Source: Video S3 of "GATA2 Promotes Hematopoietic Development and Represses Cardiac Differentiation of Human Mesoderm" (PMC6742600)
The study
The authors change GATA2 levels in human induced pluripotent stem cells (iPSCs), either switching on a GATA2 transgene with doxycycline (Dox) or knocking the gene out with CRISPR/Cas9, and ask how this affects the fates that mesoderm cells take.

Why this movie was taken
It is part of a functional check of cardiomyocyte differentiation. iGATA2-hiPSCs were grown as a monolayer and taken through a cardiac protocol based on modulating Wnt signalling, with Dox given on days 2–7 to induce GATA2. The movie is a single transmitted-light view; no fluorescent marker is described. Cultures were followed for 20 days, and in this protocol contraction can be seen from days 8–10. The day of filming, frame interval, playback speed and scale are not stated, and no clock or scale bar is visible in the two frames seen.

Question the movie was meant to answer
Do the cells in this culture beat, and if so, where and how much?

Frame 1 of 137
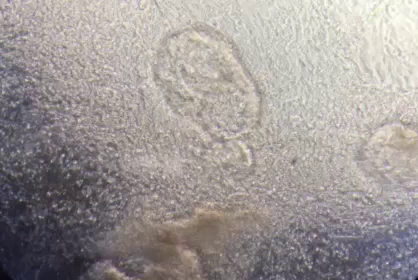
This culture is a sheet of iPSC derivatives pushed through mesoderm toward heart muscle by timed activation and then inhibition of Wnt signalling, with GATA2 induced during days 2-7, while mesoderm cells are choosing their fates. GATA2 is best known for its role in blood and blood-forming endothelium, so the test is whether mesoderm carrying extra GATA2 can still become working cardiomyocytes.

Beating is a demanding readout. Spontaneous depolarisation must open L-type calcium channels, calcium must be released from the sarcoplasmic reticulum, and sarcomeres must shorten. Gap junctions then spread the excitation, so a coupled patch twitches together and tugs passive neighbours rhythmically.

At this moment the cells form a near-confluent, granular layer that has remodelled into uneven tissue. An oval, sharply rimmed structure with a small lobe at one end stands out from the sheet, perhaps a raised cell mound or a fluid-filled cyst; a second lies at the field's edge, and a thick, out-of-focus aggregate sits nearby. The shaded part of the sheet holds many bright glints, which could be rounded or dying cells or ordinary cell borders catching oblique light, and uneven lighting makes cell density hard to judge there. Morphology alone cannot identify cardiomyocytes here, and one still frame cannot show contraction; repeated, local displacement that relaxes back would.

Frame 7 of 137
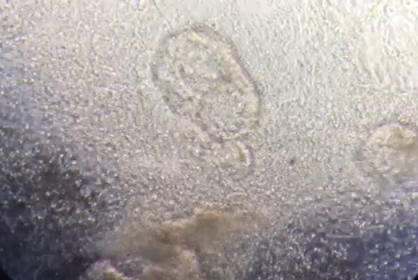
No patch of the sheet visibly shortens in this interval. The oval structure keeps its outline and stays joined to its small lobe, and neither its neighbour nor the thick aggregate is clearly tugged or relaxes back. Coupled cardiomyocytes in contraction would pull on these boundaries, so any muscle here is either between beats or too weak or too far away to move them.

The silence is weak evidence against heart muscle. Cardiomyocytes derived from iPSCs often rest for a second or more between spontaneous beats (PMC3984432), and with the frame interval unknown, these few frames could fall entirely within one rest.

The shaded region beside the oval brightens steadily, but its cells keep roughly their arrangement, so this is more likely a change in lighting or exposure than tissue thinning or moving. That also supports the earlier caution about judging cell density there.

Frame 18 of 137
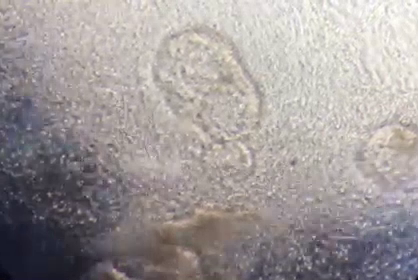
The culture still shows no beat. The oval, its lobe, the neighbouring mound and the thick aggregate keep their outlines and spacing, with no shortening and recoil, so no strong contraction is reaching them in the sampled frames. A small focus of cardiomyocytes could still go unnoticed, because soft surrounding cells and firm attachment to the dish can absorb its pull within a few cell widths.

The shaded region beside the oval first lightens, then darkens again as shade spreads over neighbouring cells. A contracting sheet can change brightness as it thickens or shifts focus, but it should also drag its cells and edges, and the adjacent oval stays put. Shifting illumination therefore remains the likelier cause. Compression blurs cell texture there, so slight twitching within that region cannot be excluded. This longer quiet stretch adds modestly to the evidence against vigorous, widespread beating, but does not rule out slow or local beating.

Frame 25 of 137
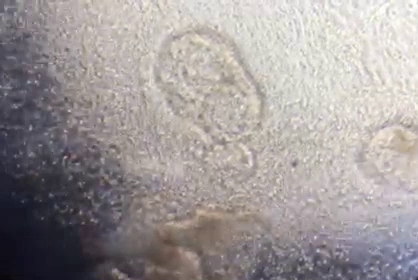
The culture remains mechanically quiet: no group of cells shortens and springs back. The oval, its lobe and the neighbouring mound hold their shapes and spacing, and a dark speck in the sheet between them barely shifts, so that stretch of tissue is not being pulled noticeably.

The spreading shade is not a travelling contraction. It creeps along the cells at one margin while lifting from those at the opposite lower margin, as expected if the light path shifts. In other iPSC-cardiomyocyte sheets, excitation passes through gap junctions at centimetres per second or faster, so at ordinary video rates it would probably cross this field within a frame or two, with cells visibly tugged and then released.

Two explanations stay open: cardiomyocytes may be present but resting, or this area may hold mostly non-muscle mesoderm derivatives. Extra GATA2 could favour the second by steering mesoderm toward blood and endothelium, but these frames cannot tell which.

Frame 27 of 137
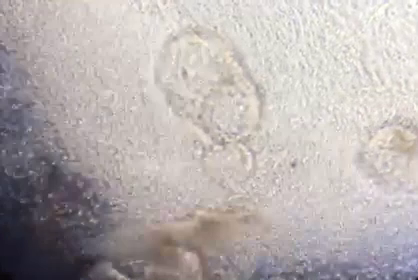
The culture still shows no clear beat, although its appearance changes abruptly. Shade lifts within a frame or two from cells beside the oval and from those near the lower margin, while the oval's rim, the neighbouring mound and the dark speck between them keep their spacing. Contracting muscle should drag these landmarks, so a shift in the light path remains the better explanation. That rests on the lack of displacement: the slow creep I cited earlier is no longer a good argument, because this change is fast.

The newly lit cells look continuous with the rest of the sheet, so shade rather than crowding makes that region look different.

Inside the oval, the cell texture smooths and a dark spot near one wall, already faintly present, stands out more boldly without moving relative to the rim. The lower end of the oval shows as a rounded region with its own boundary. Weak twitching of cells within a mound could change texture without moving its rim, but fine detail smears across the sheet at the same moment, so altered contrast and compression are likelier. Only a repeated shift and return would favour beating.

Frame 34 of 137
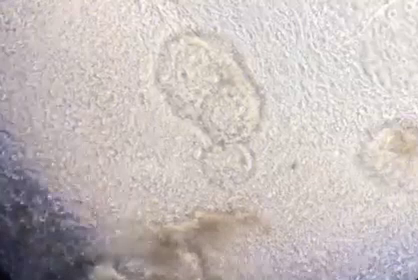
The culture remains without a clear beat. When fine detail sharpens, the oval's far rim looks slightly drawn in, but it does not relax back, while the lobe, the neighbouring mound and the dark speck keep their spacing. A twitch would shorten and recover, so this one-way change is better explained by the sharper image than by muscle.

The cell texture inside the oval changes in that same step and then settles, without repeating. This weakens the idea of weak internal twitching. Granules now show in both halves of the oval, most closely packed in its rounded lower region, which leans toward a mound of packed cells there, although a thin-walled cyst with sheet cells visible through it would look similar.

Shade then retreats abruptly from cells beside the oval without dragging them, again pointing to lighting. Cells on the oval's opposite side appear elongated and roughly aligned. Stromal, endothelial or muscle cells can all look like this, so alignment does not identify cardiomyocytes.

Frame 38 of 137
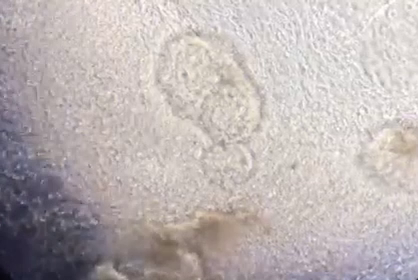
The culture remains mechanically quiet, with no group of cells visibly shortening and recoiling. The oval, its lobe, the neighbouring mound and the thick aggregate keep their outlines and spacing while shade spreads again over the cells at the sheet's margin.

The shade has now advanced and withdrawn more than once, and repetition is also what a beat would show, so it deserves a second look. Beating muscle repeats a displacement, though: cells are pulled toward the contracting patch, then released. Here the shade crosses cells near the margin with no coordinated pull on the tissue beside it. The dark corner resembles the edge of an eyepiece view, so a camera wavering over the eyepiece is probably the cause.

Inside the shaded area, individual bright cells are too smeared by compression to follow, so a small, weakly contracting focus could still be hidden there. For the clearly resolved tissue, this interval adds to the evidence against strong beating but does not show whether cardiomyocytes are absent or resting.

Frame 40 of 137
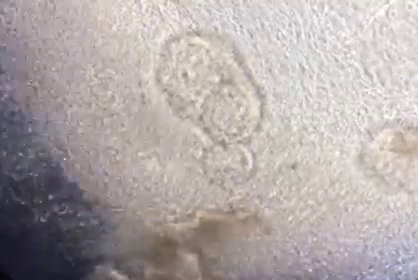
The flat sheet still shows no clear beat, but its two thickest pieces of tissue now deserve attention. In the last frame, light and dark patches rearrange in the lower part of the out-of-focus aggregate and inside the neighbouring mound, while the aggregate's upper edge, the oval, its lobe and the dark speck stay in place. In other iPSC cultures, cardiomyocytes often beat most visibly in thick, multilayered clumps, where they are less restrained by the dish, so a slight contraction here is possible.

The evidence is weak, because fine detail changes across the sheet in that same step and the shade edge becomes sharper, so an image refresh or moving light path could produce the same pattern. The bright cells within the shade also lose their earlier arrangement too abruptly to follow individually. A real beat should make the aggregate or mound return to its earlier shape, then repeat; neither return nor repeat is visible yet.

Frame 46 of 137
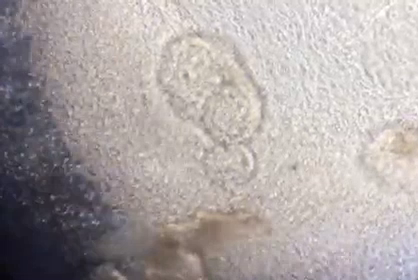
The tissue stays mechanically quiet, and the possible twitch in the thick aggregate and neighbouring mound is not borne out. Neither springs back over the next several frames: both keep their new pattern of light and dark, then change slightly again just as cell detail sharpens across the whole sheet. Cardiomyocytes must relax as calcium is pumped back into the sarcoplasmic reticulum, so a change that persists and then shifts only with image sharpness is probably not contraction.

The shade moves further over the cells at the sheet's margin, but the oval, its lobe and the dark speck are not drawn toward it. Bright cells inside the shade are re-drawn in the same sharpening step, so their apparent rearrangement cannot be read as twitching.

The clearly resolved tissue therefore still gives no sign of coupled, beating muscle. Resting cardiomyocytes, weak local beating and mostly non-muscle derivatives all remain possible.

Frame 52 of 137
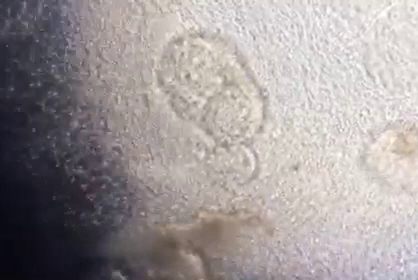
The tissue still shows no beat. Shade creeps further over the sheet, while the oval, its lobe, the neighbouring mound, the dark speck and the aggregate's edge all drift the same way by nearly the same small distance, building up step by step through the interval. Contracting cardiomyocytes would pull cells in from different sides toward the active patch, then release them. An equal drift of everything in view fits a moving camera better, and pull from a patch outside the field should weaken with distance instead.

The quiet is becoming more informative, but only modestly. Single iPSC-derived cardiomyocytes elsewhere beat anywhere from about 12 to 66 times a minute (PMC3984432); if this is ordinary real-time video, roughly two seconds have passed, enough for a beat at the faster of these rates. Two GATA2-knockout cultures from the same study beat about once every 64 frames, so if they were filmed at a similar frame rate, this stretch could still hold less than one full cycle. Slow muscle could be resting, and the shaded cells remain too poorly resolved to judge.

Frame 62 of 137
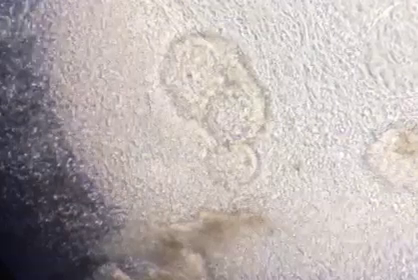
The tissue still shows no beat, and the shared drift of the last interval does not end in a recoil. The oval, its lobe, the mound and the dark speck creep slightly further together, then almost stop. Cardiomyocytes pulling from outside the field would have to relax and let the tissue spring back, so slow camera drift is now the better explanation.

Shade deepens over the sheet's margin, then withdraws abruptly in the last step. The cells it uncovers and the neighbouring mound are not visibly dragged, so this is again lighting rather than contraction.

The changed light does clarify the anatomy. The lobe now has a nearly complete round outline, and the oval's lower half stands out as a second rounded compartment. These could be adjoining cell mounds or linked cysts, which can form when epithelial or endothelial layers enclose fluid; shape alone cannot decide. Neither pulses, so neither shows evidence of beating muscle, though quiescent cardiomyocytes remain possible.

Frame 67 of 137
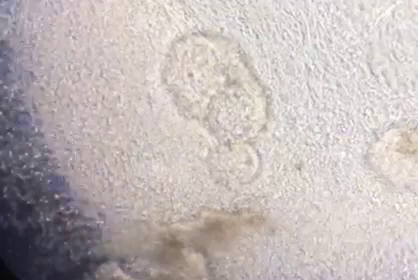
The tissue still shows no beat. The oval, its lobe, the neighbouring mound and the dark speck keep their spacing, apart from a very slight shared drift that does not recoil. Shade withdraws over several frames from the sheet's margin, but the cells it uncovers are not pulled along with it.

Those uncovered cells look like the same fine-grained, continuous layer as their neighbours. At the edge of the light path, oblique light probably makes ordinary cell borders and granules glint against a dark background, so the glints are poor evidence of rounded or dying cells. Some dying cells could still be scattered there, as compression blurs the boundary.

More of the sheet can now be judged, and it too shows no coordinated shortening. Nearly half the movie has passed without a convincing contraction, but quiescent or very slow cardiomyocytes remain possible.

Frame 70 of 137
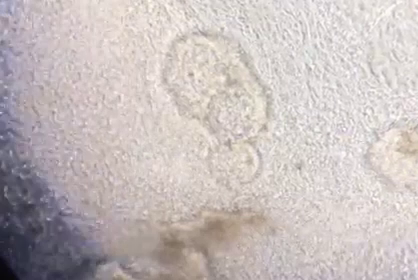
The tissue remains mechanically quiet over these three frames. The oval, its lobe, the neighbouring mound and the dark speck hold their spacing, while shade withdraws further from the sheet's margin. The cells it uncovers form the same fine-grained layer as their neighbours and are not visibly pulled, which supports the earlier reading of the glints as a lighting effect rather than dying cells.

So short a stretch adds little about rhythm, since it could fit inside the rest between two beats. Silence also need not mean that heart muscle failed to form. The filming day is unknown, and before about days 8-10 of this protocol, cardiac cells may not yet contract visibly. Cooling outside the incubator can also slow spontaneous pacemaking in iPSC-derived cardiomyocytes, though nothing here shows that it did. Diversion of mesoderm by GATA2 therefore remains only one possible explanation.

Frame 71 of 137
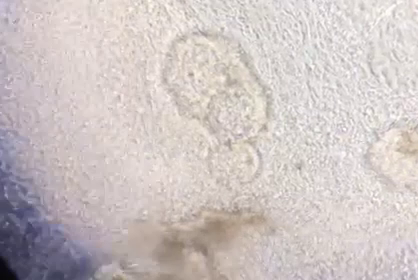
The tissue shows no contraction in this single-frame step. The oval, its lobe, the neighbouring mound and the dark speck hold their positions, while shade pulls back abruptly from the sheet's margin and uncovers more of the same fine-grained cell layer.

Timing adds a small argument against muscle here. In other iPSC-derived cardiomyocytes, shortening usually takes a tenth of a second or more to peak and relaxation takes longer, so at ordinary video rates a twitch should build and fade over several frames. A full-sized jump in one frame, without displacement of adjoining cells, better fits a moving light path, although the real frame interval is unknown.

The thick aggregate's side nearest the shade also changes, but its upper edge stays put and the altered part is smeared into flat blocks by compression. A faint twitch there cannot be excluded, but one step gives no evidence of recoil.

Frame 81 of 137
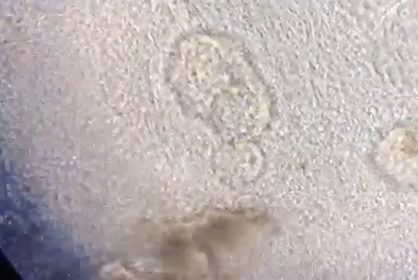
The tissue shows no beat, but it shifts enough to deserve a closer look. The oval, its lobe, the neighbouring mound, the aggregate's edge and the dark speck start almost still, then move the same way at a fairly steady pace, while shade first lifts and then sweeps back. The travel is uneven: the oval's wall nearest the shade moves least, its opposite wall more, and the mound and the sheet beyond it most. Unequal movement is what active muscle could produce, because cells near a contracting patch travel farther than anchored ones. Here, however, the difference grows gradually across the whole field instead of centring on one patch, which fits a camera that shifts and tilts or changes magnification slightly. No tissue recoils within the interval.

While the shade is withdrawn, the sheet's margin reveals a small ring and an elongated loop beside it, both persisting for several frames. They may be small cysts, or folded or raised cells, so this margin is less uniform than I described. Neither visibly pulses before shade covers them again.

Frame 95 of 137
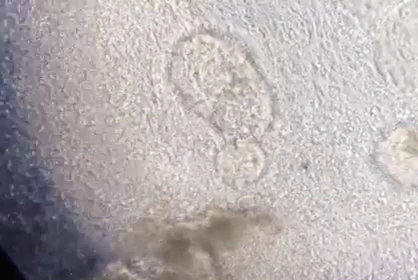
The tissue still shows no beat, and the uneven shift of the last interval is not followed by a repeating contraction. The oval, its lobe and the neighbouring mound keep almost the same spacing, with small shared movements, including a brief partial reversal that all of them make together, but no local cycle of shortening and relaxation. Shade withdraws briefly from the sheet's margin, returns, then spreads without dragging the cells it covers, so drift and wavering light remain the better explanation.

Late in the interval cell detail sharpens and the anatomy becomes clearer. The lobe is a complete ring joined to the oval by a narrow waist, and the oval has a smooth rim partly set off from its granular contents. Granules show in both halves, and the lower half still reads as a rounded, more closely granular region, although the boundary between the halves is fainter in this light. The separate rim leans toward a layered or cystic body, perhaps an epithelial or endothelial wall, although a rounded mound in better focus could look similar. Quiescent cardiomyocytes remain possible in either half.

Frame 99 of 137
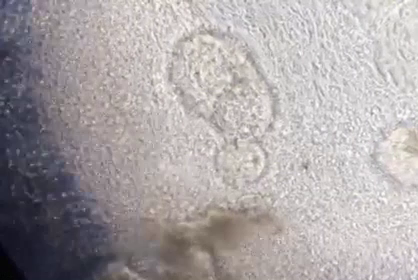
The tissue still shows no beat. The oval, its ringed lobe, the neighbouring mound and the dark speck hold their spacing, while shade spreads over the sheet's margin, fastest in the last two steps, without pulling on the cells beside it.

The dark patches in the thick aggregate soften and rearrange in the final step, but its upper edge stays roughly in place. Cell texture is redrawn across the margin in the same step, so contraction is not needed to explain this, and no recoil is visible yet.

If this is ordinary real-time video, between three and four seconds have now passed, room for at least one beat at 30 per minute. The movie has also run longer than the roughly 64-frame beat cycle of the study's two GATA2-knockout cultures, if they were filmed at a similar frame rate. Rhythmic, vigorous beating in the clearly seen tissue is therefore increasingly unlikely. Faint twitching is harder to exclude, because compression seems to carry fine cell texture over nearly unchanged between refreshes and could hide very small movements. Slow, quiescent or immature cardiomyocytes, or mostly non-muscle derivatives, all remain possible.

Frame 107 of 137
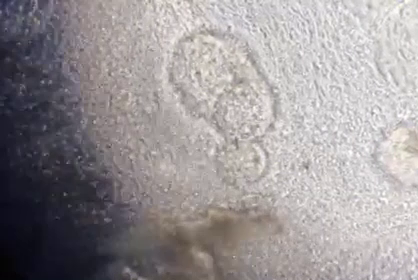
The tissue still shows no beat, and the softening I noted in the thick aggregate does not reverse as a twitch should. Its dark patches blur a little further while its upper edge stays put, so altered light and focus remain the better explanation. The oval, the neighbouring mound and the dark speck also keep their spacing as shade creeps over the sheet's margin and then deepens abruptly in the last step, without dragging cells.

The lobe deserves a check, because its wall on the shaded side fades in that step and makes it look narrower. Its opposite wall and its waist with the oval hold still, and the faded wall does not clearly move inward, so lost contrast is likelier than contraction. A return to the wider shape while the light stayed constant would reopen the question. The complete ring I described earlier therefore depends partly on lighting and is weaker evidence for a cyst wall. Resting cardiomyocytes remain possible.

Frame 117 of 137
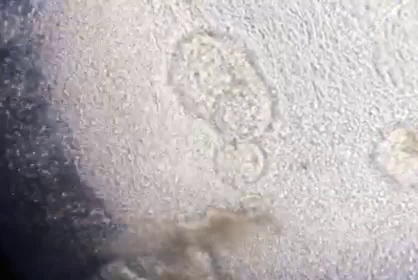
The tissue still shows no beat, and the lobe gives no support for a contraction. Its faded wall reappears on the shaded side, but only as shade withdraws abruptly at the end of the interval. The lobe looks whole again because the light returned, so this is not the recoil under steady light that I asked for. While the light was nearly constant, the lobe neither narrowed nor widened noticeably.

The long shared drift now turns back: the oval, the lobe, the dark speck and the aggregate's edge retreat together over several frames, most quickly as the shade lifts, and the neighbouring mound goes slightly farther. A return could look like muscle relaxing, but released tissue should spring back around one patch. Here the whole field reverses, with the same gradual difference from one side to the other as before, so camera movement fits better.

The better light also brings out a faint, rounded pale patch beside the lobe, perhaps a thin cyst or raised fold, though it appears in the same step as the light change. Small structures at this margin could be hidden whenever shade covers them, and weak local beating there remains possible.

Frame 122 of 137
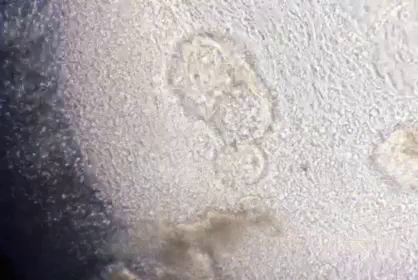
The tissue still shows no beat. The oval, the lobe's outer wall, the neighbouring mound and the dark speck keep their spacing while the whole field slides slightly in one direction, and shade shifts back and forth at the sheet's margin without dragging cells. Because every landmark slides by the same amount, no patch is pulling on the rest. Texture then changes everywhere in the last step as fine detail sharpens. The thick aggregate's dark patches are redrawn too, but its upper edge keeps its shape, so this is no evidence of a twitch.

The sharper view separates the oval's contents: its lower half is a rounded, granular region, while the upper half looks smoother, with folded lines. Packed cells beside a thinner-walled cavity would look like this, though overlapping layers could too. The faint pale patch beside the lobe persists until the sharpening, then mostly gives way to ordinary granular sheet, which weakens the idea of a cyst there.

Cardiomyocytes in either half would still have to shorten and recoil to reveal themselves; resting or absent muscle both remain possible.

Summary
The culture is iPSC-derived mesoderm taken toward heart muscle by Wnt modulation, with GATA2 induced on days 2-7. Working cardiomyocytes would use calcium release to shorten sarcomeres and gap junctions to twitch together, tugging their neighbours before relaxing. From frame 1 to frame 122 no clearly seen tissue did this; the remaining frames repeat frame 122 as a still, so they add no evidence. The oval, its lobe, the mound and the sheet around them drifted together by about a tenth of the oval's length, and when the drift turned back (for example frames 108-117) they reversed together, which fits camera movement. A possible twitch in the aggregate and mound (frame 40) did not recoil, and the uneven shift ending at frame 81 grew gradually across the whole field instead of centring on one patch. Shade repeatedly crossed the sheet without dragging cells, so it reports lighting rather than contraction or cell density. The time scale is unknown; at about 30 frames per second, this covers roughly four seconds. Cell fate did not visibly change, and would not be expected to over seconds.

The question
Largely answered for the well-lit tissue: I saw no convincing beating, so there is no beating area to locate. Two GATA2-knockout cultures from the same study show what beating looks like: each contracts about once every 64 frames, and patches move locally by about 1-3% of the field's width. Here, beyond the shared drift, local movement in the well-lit tissue stays below about 0.2% of the field's width, through a stretch that would hold nearly two such cycles if the frame rates match. Weak twitching in the shaded cells or the blurred aggregate could still be hidden, and slower muscle could be resting. Magnifications may differ, and without a Dox-free culture of the same line, a marker or the filming day, the movie cannot show that cardiomyocytes are absent or that GATA2 prevented them from forming. It is consistent with impaired cardiac differentiation, but does not prove it.

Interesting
1. The oval seems to join a rounded, granular lower part to a smoother upper part, with a lobe attached (visible from about frame 25, clearest in frames 62 and 122). It could be packed cells beside an epithelial or endothelial cyst. One beating GATA2-knockout culture also contains rounded, pale bodies, so such structures need not be caused by GATA2 induction. Low confidence in identity, because detail changes with image sharpness. Confocal sections stained for CD31, VE-cadherin, E-cadherin and cardiac troponin T would test this.

2. Elongated cells lie roughly parallel beside the oval (frames 34 and 62). They could be stromal, endothelial or immature muscle cells. Alignment is moderately certain; identity is unknown. Staining for CD31, PDGFRB, α-actinin and troponin T, compared with cultures without Dox, would test whether GATA2 shifts these fates.

3. The mound and aggregate are thick, yet show no clear beat. They may be non-muscle, or hold cardiomyocytes that are immature or lack pacemaking. The absence of strong beating during filming is well supported in the mound, less so in the aggregate. Calcium imaging with electrical pacing at 37 °C, then troponin staining, would separate these.

